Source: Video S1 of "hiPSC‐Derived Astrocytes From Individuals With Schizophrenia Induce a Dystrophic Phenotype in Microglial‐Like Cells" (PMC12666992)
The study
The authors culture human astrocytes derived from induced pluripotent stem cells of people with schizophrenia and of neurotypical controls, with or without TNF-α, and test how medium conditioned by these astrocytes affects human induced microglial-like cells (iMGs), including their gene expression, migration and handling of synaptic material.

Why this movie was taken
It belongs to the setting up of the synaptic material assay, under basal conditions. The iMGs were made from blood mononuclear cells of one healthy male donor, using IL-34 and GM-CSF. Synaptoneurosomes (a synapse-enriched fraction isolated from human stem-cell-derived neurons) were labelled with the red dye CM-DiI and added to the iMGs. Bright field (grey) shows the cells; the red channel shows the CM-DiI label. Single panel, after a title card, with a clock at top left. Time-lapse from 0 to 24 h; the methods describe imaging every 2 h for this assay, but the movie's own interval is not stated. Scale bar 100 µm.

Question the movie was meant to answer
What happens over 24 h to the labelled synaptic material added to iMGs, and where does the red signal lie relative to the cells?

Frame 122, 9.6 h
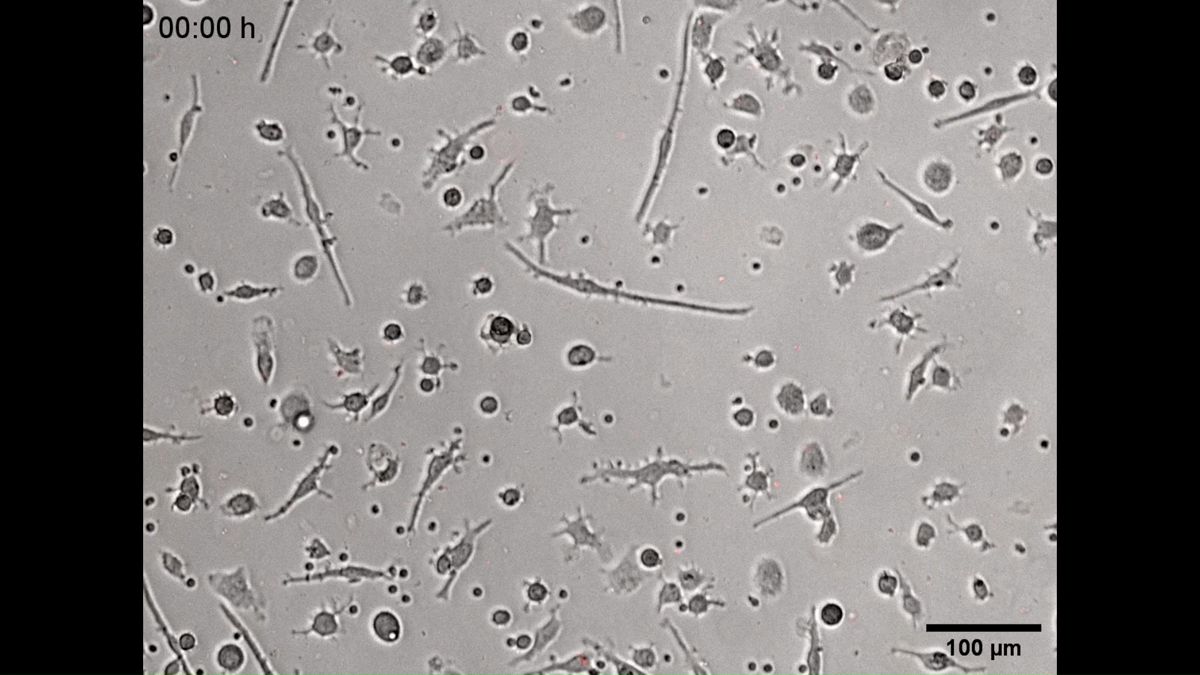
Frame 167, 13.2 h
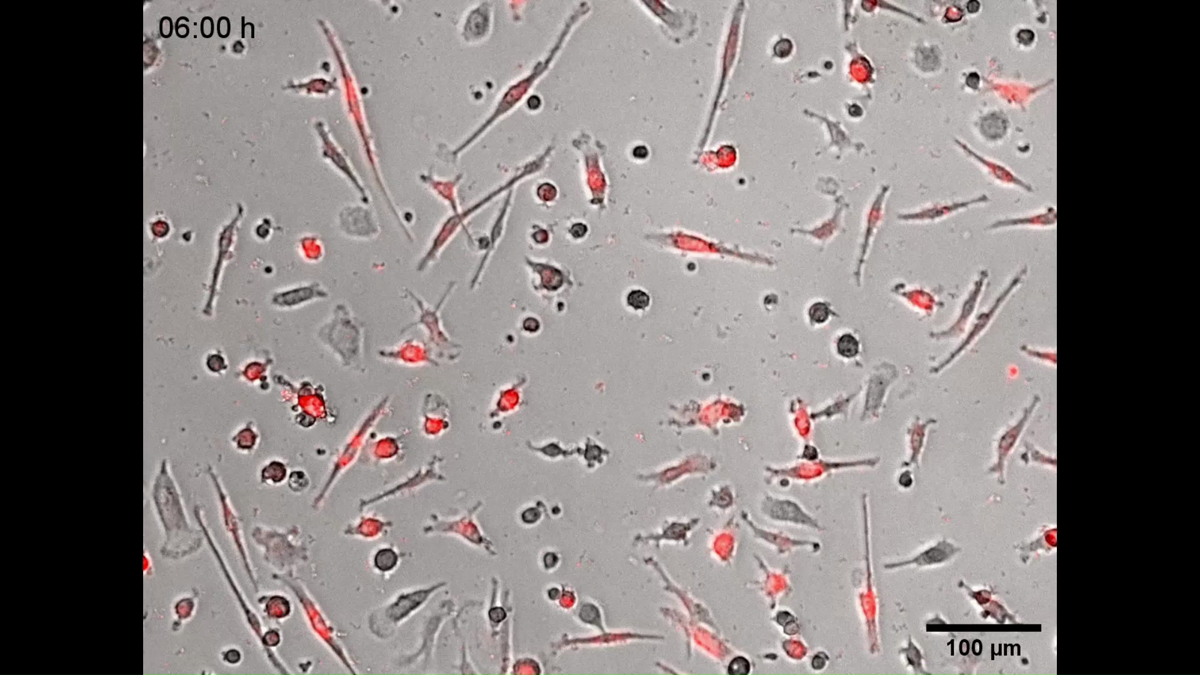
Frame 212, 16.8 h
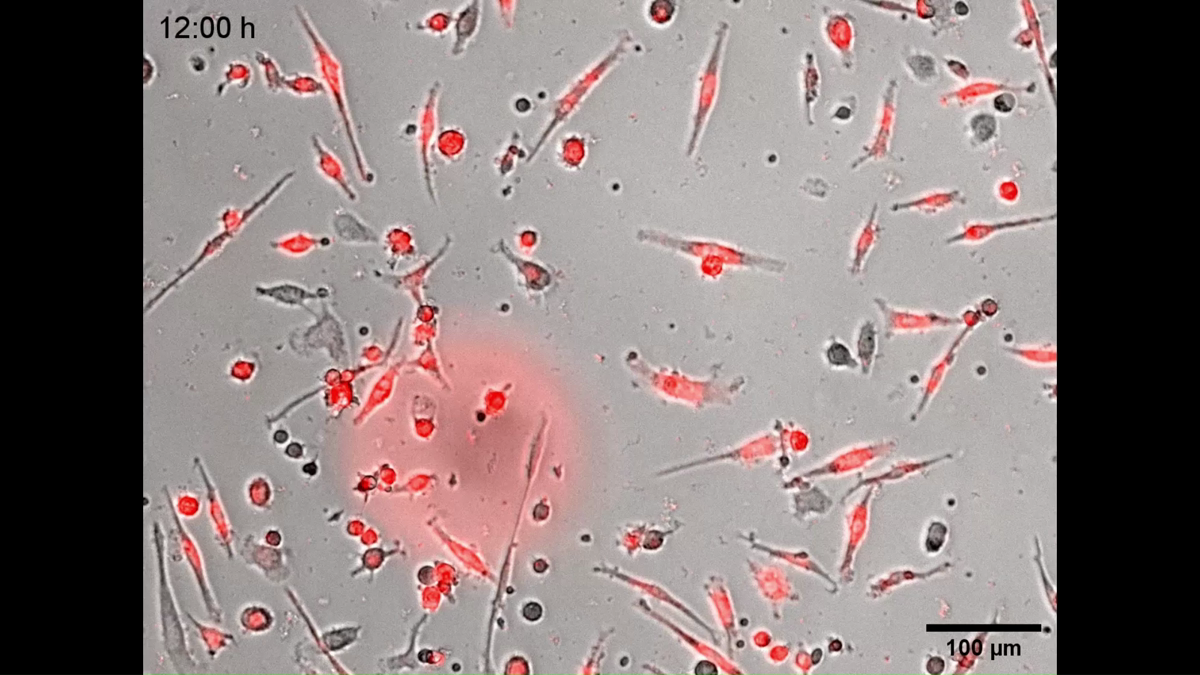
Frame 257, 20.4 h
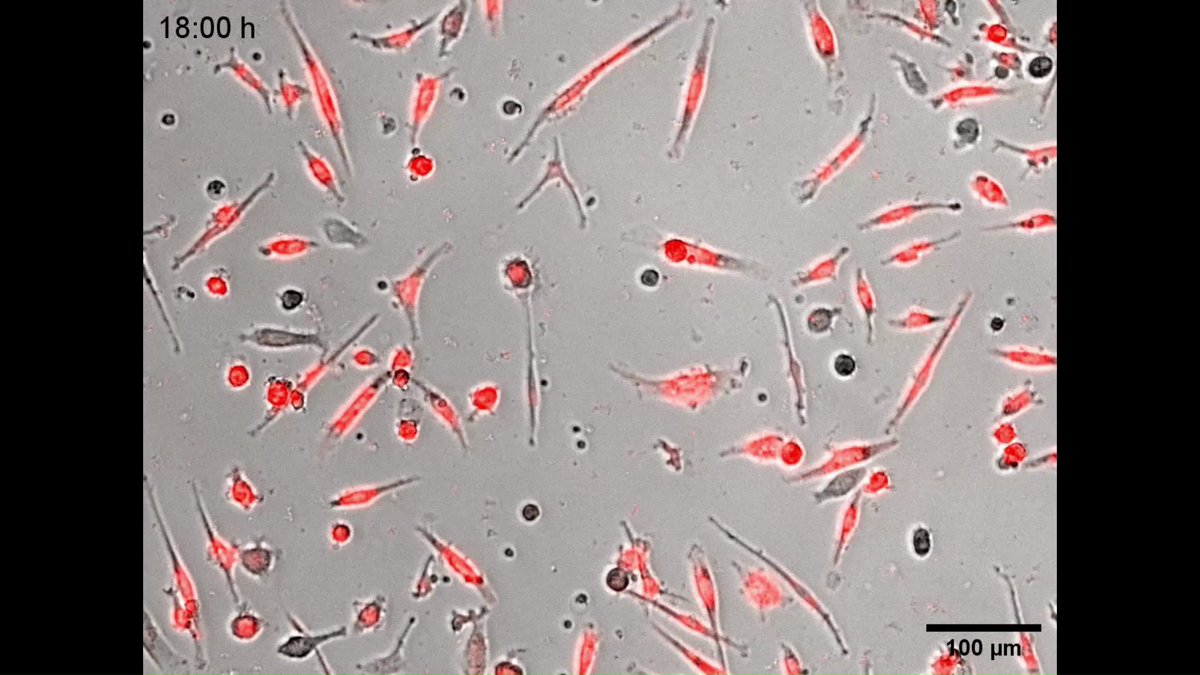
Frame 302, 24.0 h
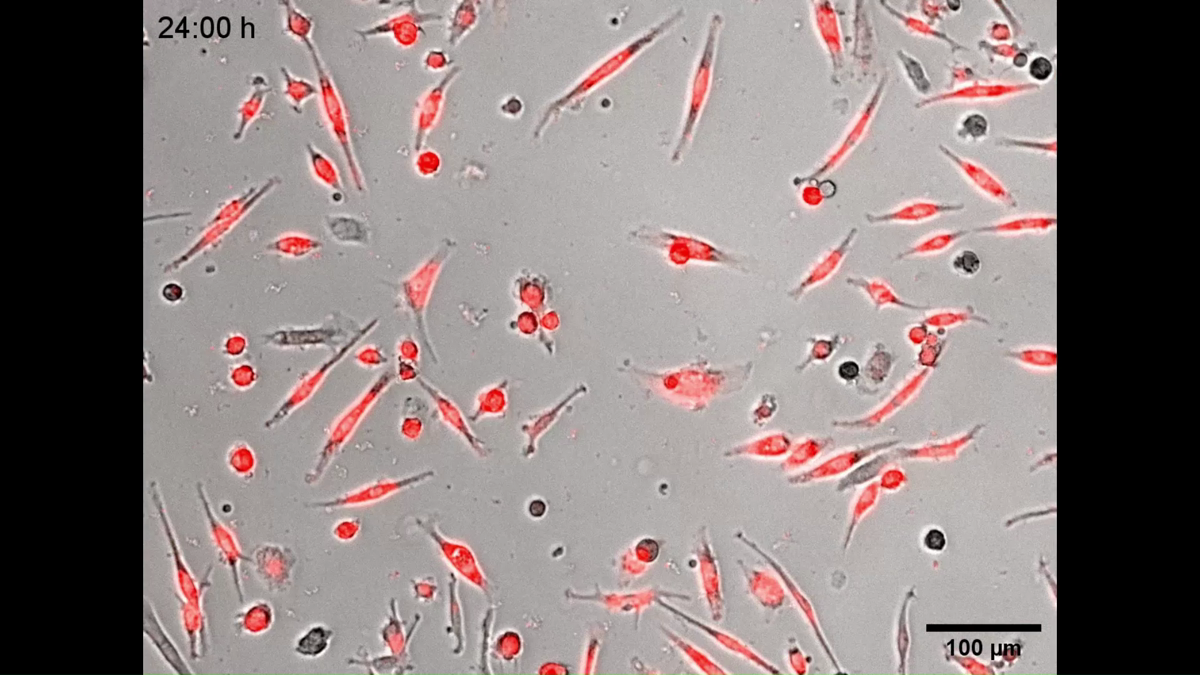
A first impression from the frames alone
A loaded iMG reaches a stationary pale ghost, whose visible area then dwindles. Seen: a pale, granular, unlabelled body keeps about the same place relative to the field from 00:00 to 14:00 h. A loaded spindle extends toward it and its tip reaches it by 16:00 h; the pale body stays at the tip at 18:00 to 22:00 h and is hardly discernible by 24:00 h. Inference: this could be slow, nibbling clearance of a dead cell remnant by an iMG already full of synaptic label, meaning that loading does not end appetite for other prey. The pale shape at the tip could instead be the iMG's own lamella covering or dislodging the remnant.

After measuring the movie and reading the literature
Loaded microglia-like cell handles a cell remnant; clearance unshown
In one event, a human microglia-like cell already full of red synaptic material lays its tip on an immobile pale patch, probably the remains of another cell, and the patch changes shape over six hours, but only a slight retreat of its free edge is measurable and another cell covers the spot at the end, so eating is not shown.

Microglia-like cells in this culture feed on red synaptoneurosomes for a day. Does one that is already full also eat the remains of another cell? The decisive tests, a viability or membrane label and short intervals, are missing, and everything below rests on one body, one spindle and one movie.

The pale body is real. It is about 21-25 by 18-20 um and moves only with the stage; its apparent jump between 0 and 2 h is a field shift, and its last small step is shared by a neighbouring pale patch. Its lumpy texture is fixed: at 14 h it matches its 2 h image at 0.87-0.89, where 170 detections have a median of 0.22. A living macrophage should ruffle or move, so a dead, substrate-bound remnant is likely, but inferred. The second patch, left exposed when a round body departs, shows that residues occur here.

The contact is real. The red spindle's tip nears the body at 12 and 14 h and lies on it at four of four time points from 16 to 22 h. The half of the body away from the tip keeps its pattern at 16 h (0.88), then loses it at 18 and 20 h (0.46, 0.44), while the second patch stays recognisable (0.78-0.92). At 22 h a ring sits at the tip: a phagocytic cup, or the spindle's own lamella.

The 'dwindling' is equivocal. Dark area of the whole site is not reduced at 22 h (264 against 229 pixels at 14 h), and the 20 h dip falls on the softest frame and is shared by the untouched patch. These counts include the tip, however. Measured on the free side, the edge retreats by about 2-5 pixels (2-4 um) after contact, which favours some removal or folding, though the dark area there stays near its earlier range. At 24 h a red rounded body and ring-like vesicles cover the site, so disappearance cannot be read.

Two earlier contacts, a process at 6 h and a weakly loaded spindle at 8 h, left the body unchanged at 10 h. Touch does not mean eating, and one later contact cannot show that loading matters.

In the passages searched, the paper does not mention this; its index counts red area only, and Figs. 4, S4, S10, S11 and S12 do not follow it. Precedents exist: macrophages grab and eat footprints of dying cells and then eat more; microglia engulf corpses in sequence and consume microglial debris. Myelin-laden macrophages lose appetite.

Verdict: contact and changed appearance of a probable remnant, yes; progressive clearance and continuing appetite, not shown.

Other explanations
1. True piecemeal engulfment, finished by 24 h (about 22%). For: free edge retreats 2-5 px after contact, texture of the free half lost from 18 h, ring at 22 h, no dark residue in the small uncovered strip at 24 h. Against: whole-disc dark area not reduced at 22 h (264 against 229), left-half dark area back to 102 at 22 h, 24 h site covered and haloed.
2. The spindle's own lamella or ruffle covers or hides the body from 16 h (about 18%). For: ring at 22 h is continuous with the tip; texture loss could be covering. Against: at 16 h the free half is still the old texture in place (0.88), and the pale outline remains at 18-20 h.
3. A living flat cell (about 5%). For: other pale bodies, such as the one upper left in a check, change shape and look alive, so paleness alone proves nothing. Against: no movement of its own and fixed texture for 14 h.
4. Incidental contact during migration, no appetite: compatible with the best explanation and rival 2. An iMG process at 6 h and a weakly loaded spindle at 8 h touched it, and at 10 h it was unchanged (0.96 whole body).
5. Drift, held frames or focus as the whole cause: rejected for the contact and the 18-22 h texture change; accepted for much of the 20 h dip.

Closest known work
Nearest: PMC12528690 (opened by passages). Apoptotic adherent cells leave a substrate-anchored membrane 'footprint of death' (about 194 um2 of branches in MEFs); macrophages 'grab' strands and engulf its vesicles, and footprint-primed macrophages take up more apoptotic cells. Same: fixed residue handled by a phagocyte, and feeding not ending appetite. Differs: labelled, mouse macrophages, uptake shown. Left as new here: only the setting, an unlabelled residue in a human iMG culture touched by a synaptoneurosome-loaded cell, n = 1, no uptake shown.
PMC9674339 (opened): zebrafish microglia engulf apoptotic neurons one after another through branches; aborted attempts discussed. Differs: in vivo, whole cells.
PMC11524473 (opened): zebrafish microglia eat debris of dead microglia. Differs: labelled, in vivo.
PMC9592609 (opened): states that microglia can engulf microglial debris in vitro. Differs: pHrodo-labelled debris, no earlier synaptic meal.
PMC4858887 (opened): myelin-laden macrophages lose capacity for apoptotic cells, so the effect of loading depends on cargo.
PMC5964317 (search result only): microglial trogocytosis of presynapses.

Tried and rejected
First candidate, a pale body upper left in the field: changes shape and is clear at 24 h, so a flat cell, not the event. Whole-frame phase correlation gave a wrong 0-2 h shift, replaced by voting of local patches. Area masks at 12 and 14 h, and the footprint mask of a check (so its '0.40 covered'), merged with debris and are not relied on. My first reading that nothing shrinks by 22 h used counts that include the tip; the fiducial test of the free edge went partly against it, and the claim is now 'equivocal'. The left-edge value at 24 h (-15) is the dark bulb of the spindle tip, not the remnant. Red content of the spindle cannot report uptake of an unlabelled body.

